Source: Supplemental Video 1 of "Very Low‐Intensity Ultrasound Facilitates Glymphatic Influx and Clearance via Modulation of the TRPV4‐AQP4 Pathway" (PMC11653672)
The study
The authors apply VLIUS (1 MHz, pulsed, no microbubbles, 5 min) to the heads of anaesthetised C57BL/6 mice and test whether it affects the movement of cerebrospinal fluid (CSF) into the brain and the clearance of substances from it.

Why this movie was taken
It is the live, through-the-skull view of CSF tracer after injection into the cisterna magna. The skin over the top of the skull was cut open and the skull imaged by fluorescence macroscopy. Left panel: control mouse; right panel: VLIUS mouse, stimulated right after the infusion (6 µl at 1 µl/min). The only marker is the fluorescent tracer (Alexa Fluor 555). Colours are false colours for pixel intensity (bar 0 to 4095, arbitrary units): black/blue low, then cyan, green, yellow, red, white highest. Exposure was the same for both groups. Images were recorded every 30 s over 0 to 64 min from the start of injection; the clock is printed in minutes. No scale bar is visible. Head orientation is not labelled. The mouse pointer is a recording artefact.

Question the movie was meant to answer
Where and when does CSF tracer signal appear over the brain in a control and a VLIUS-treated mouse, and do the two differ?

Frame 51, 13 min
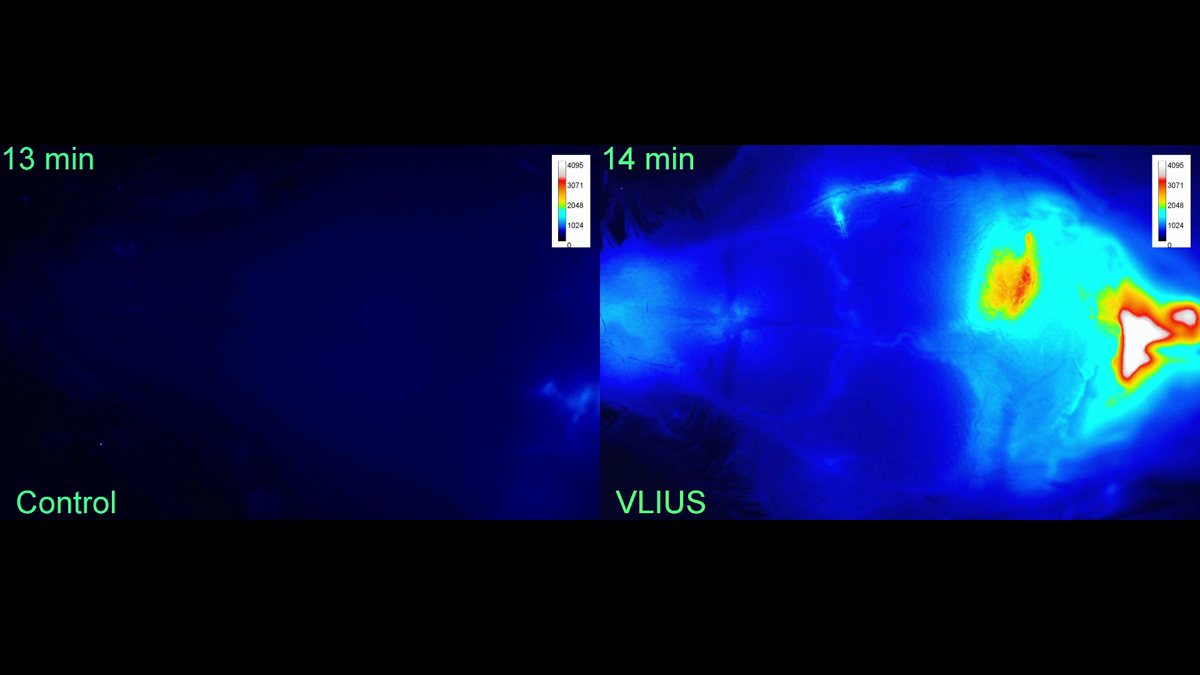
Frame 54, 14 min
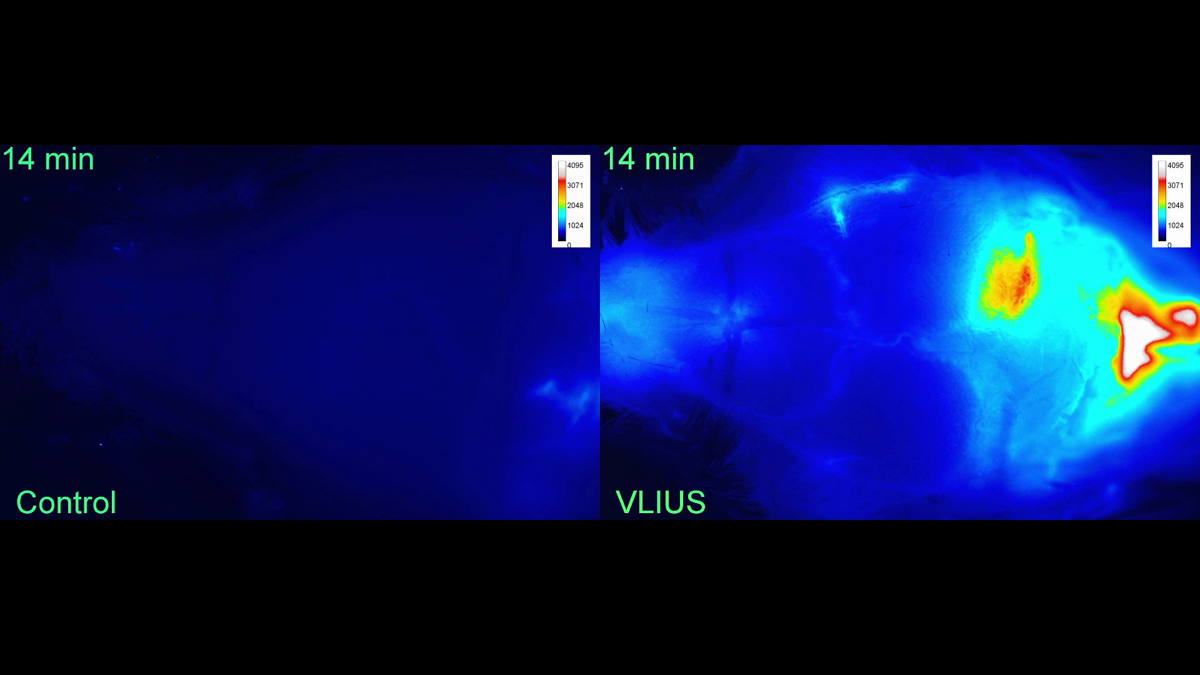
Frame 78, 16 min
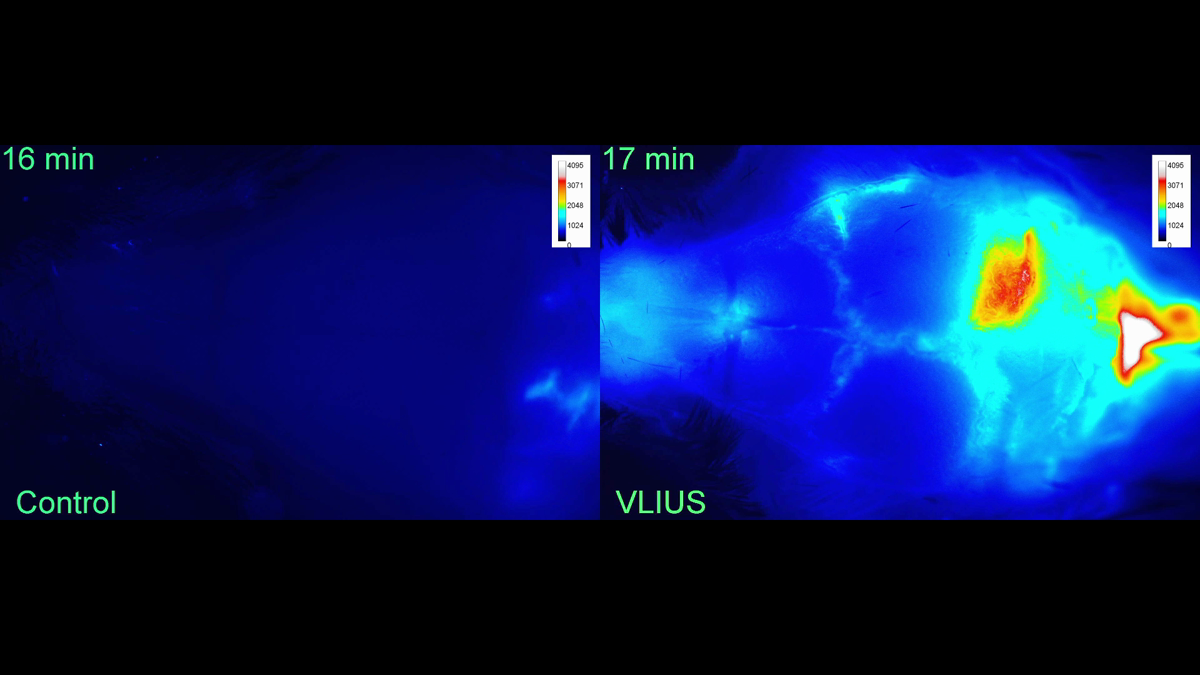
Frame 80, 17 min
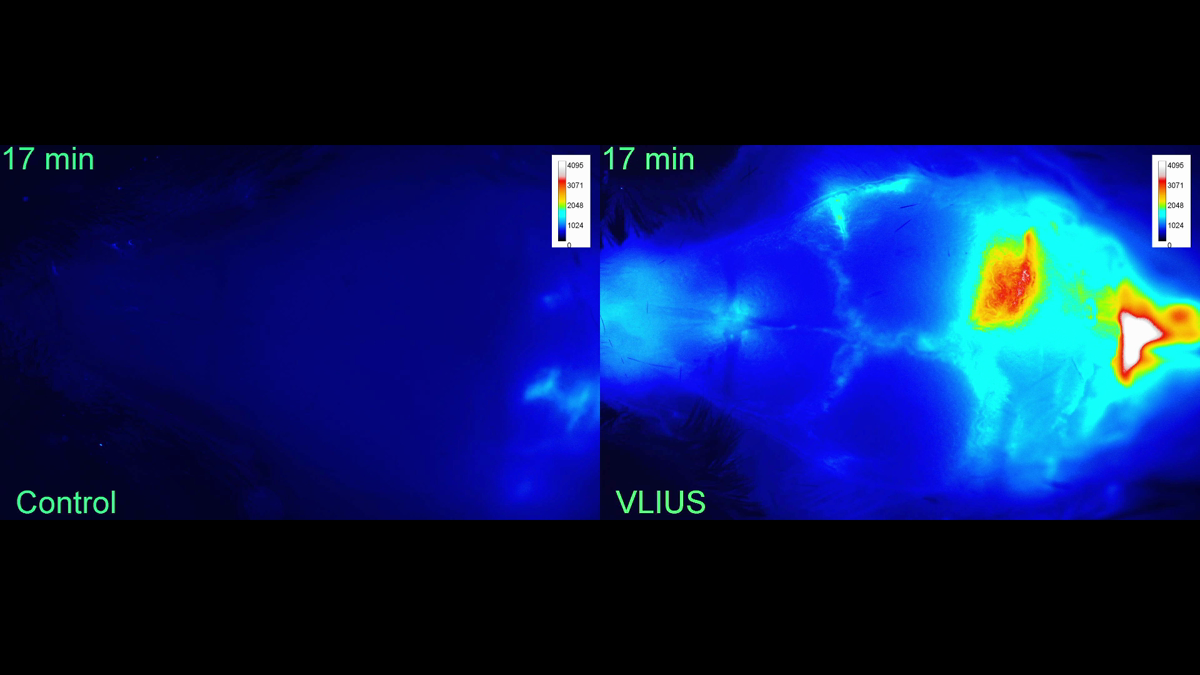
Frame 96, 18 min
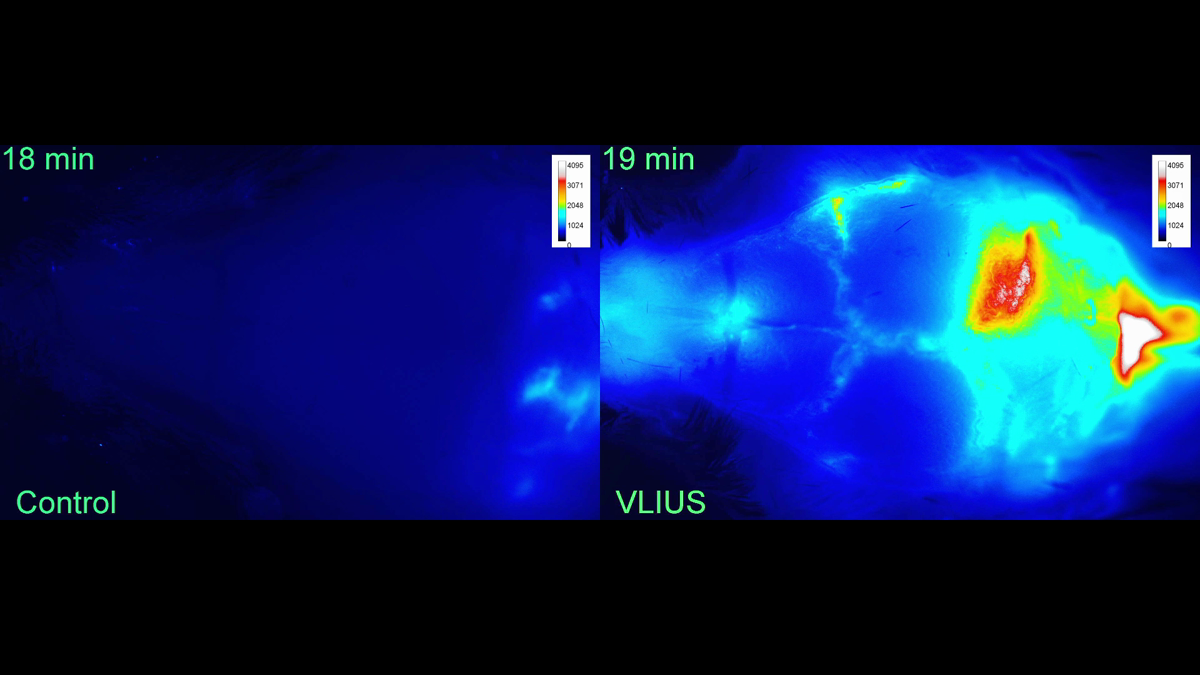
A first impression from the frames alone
The side that fills first caudally is also the side that fills first laterally, and it is opposite in the two mice. Seen: in the control, the first and brightest caudal patch lies on one side of the midline. The lateral streak on that side emerges at about 23 min and the opposite forked site at about 27 min. In the VLIUS mouse, the early cerebellar patch and the first lateral branch share the other side, and the matching lateral focus appears several minutes later. The side bias therefore seems to carry from the cerebellar region to the lateral skull. Inference: left and right CSF streams may stay partly separate through the basal cisterns, so needle position, head tilt or one-sided resistance could set which hemisphere receives tracer first. The background does not predict this. Two animals could agree by chance.

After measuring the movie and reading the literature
Tracer arrives first on one side
In both of the two mice filmed, dye put into the fluid at the back of the head appeared minutes earlier on one side, both over the rear of the brain and at the side of the skull, and the leading side was opposite in the two mice; why is unknown.

The tests that would settle the cause could not be run: more animals, a deliberately offset needle, a tilted head, or a view of the brain's underside. What follows is an order of arrival in two mice, one control and one treated.

Tracer put into the cisterna magna is expected to spread around both sides of the brain and rise along the arteries on each flank. In 2 of 2 mice it reaches one side first, both over the rear of the brain and at the branched streak on the side of the skull, and the leading side is opposite in the two.

After turning colours back into intensity, the control's image-bottom caudal patch passes a fixed level at 15.0 min and the top one at 19.0; the streaks follow at 27.1 and 30.7. In the VLIUS mouse the top streak passes at 13.5 and the bottom at 20.5, with the top caudal patch leading by 8.5 to 12.6 min. Moving boxes and thresholds did not reverse these orders.

Several measurements weaken the story. A fixed level can be reached sooner simply because one side ends brighter. Scaled to its own final rise, the VLIUS lateral lead remains at 2.5 to 6.2 min, but the control's falls to 0.9 to 3.1 min early and is about nil by half-rise. The control's caudal patches swap rank at about 39 min while its streaks do not. The VLIUS picture snaps into focus at frame 34 with the top streak already present, so that onset is unknown. The VLIUS injection pool sits near the midline.

Light alone is unlikely: correcting for the early brightness ratios keeps the order. The transducer was centred, and the control is biased too.

A one-sided head start at the injection, carried forward, is my leading reading, at about 45%. Chance agreement of separate local differences, with probability one in four for two mice, is close behind. Separate left and right streams are inferred, not seen.

Fig. 1G and the graphical abstract appear to show these mice and print the lateral order, but crop most of the caudal region, and no text found or plot seen mentions side. The other movie is a neck lymph node view. The nearest paper opened, PMC12176260, describes one-sided imaging. Nine searches and the papers opened found no report of same-side order front and back; that is absence in a limited search.

The use is practical: anyone measuring one hemisphere should check both.

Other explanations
1. Independent local side differences that agree by chance. For: chance of both mice agreeing is 1/4; the control caudal order reverses at 38.5-39.7 min and its lateral lead fades by half-rise. Against: nothing decisive. About 40%.

2. Uneven light, bone transparency or view as the main cause. For: the early dorsal brightness leans the same way as the bias (top/bottom 0.89 control, 1.14 VLIUS), and scaling to the final level shrinks the control lateral lead. Against: correcting for those ratios keeps it (control lateral 27.1 vs 30.1 min; VLIUS 13.5 vs 19.6 at level 700); an early lead survives self-scaling in all four comparisons; control lateral boxes are equal before arrival (88 vs 88, frame 1). VLIUS frame 1 already contains tracer, so 1.14 is not a pure light measure. About 10%.

3. One-sided ultrasound. Against: transducer centred, and the untreated mouse is biased too. Under 5%.

4. Glow spreading from the caudal patch. Against: lateral signals are separate branched streaks with local contrast. Under 2%.

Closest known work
Nearest outside paper opened: PMC12176260: same kind of transcranial macroscopy (Olympus MVX10) of tracer along the middle cerebral artery after cisterna magna infusion. Differs: the passages read describe imaging on one side (contralateral to the implant) and no two-sided timing. Left as new: same-side early order, caudal and lateral, in 2 of 2 mice.

PMC11653672 (source, opened): prints the lateral order in Fig. 1G without remarking on it.

PMC7706057 (opened): transcranial near-infrared CSF tracer; says exact tracer location cannot be distinguished; no side order in passages found.

PMC10449788, PMC6186187 (opened): intracisternal MRI in mice and rats; no match for asymmetry words.

PMC7844902, PMC8290550, PMC10914778, PMC12927245 (opened): nothing on this found.

PMC7979157 (not opened; abstract): whether periarterial flow is an injection artefact; not about side.

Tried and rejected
Sharpness jump as the cause of the order: rejected (control jump at frame 54 precedes lateral arrival; VLIUS caudal difference predates frame 34), though the VLIUS top lateral onset stays unknown. Box and threshold choice: no reversal of fixed-level onsets. Gain: corrected and self-scaled; early order survives, but the control lateral lead is much reduced and at 50% of the 95th percentile is -0.4 min. My earlier claim that an 11% light difference was negligible is replaced by this test. View tilt: control sites about 130 and 127 px from the midline; VLIUS sites are less even, so tilt is not excluded there. Off-midline needle: not visible in VLIUS, out of field in control. Lasting bias everywhere: rejected in control caudal. Video 2 as a replicate: different injection and view. Movie against figure clock was not measured.

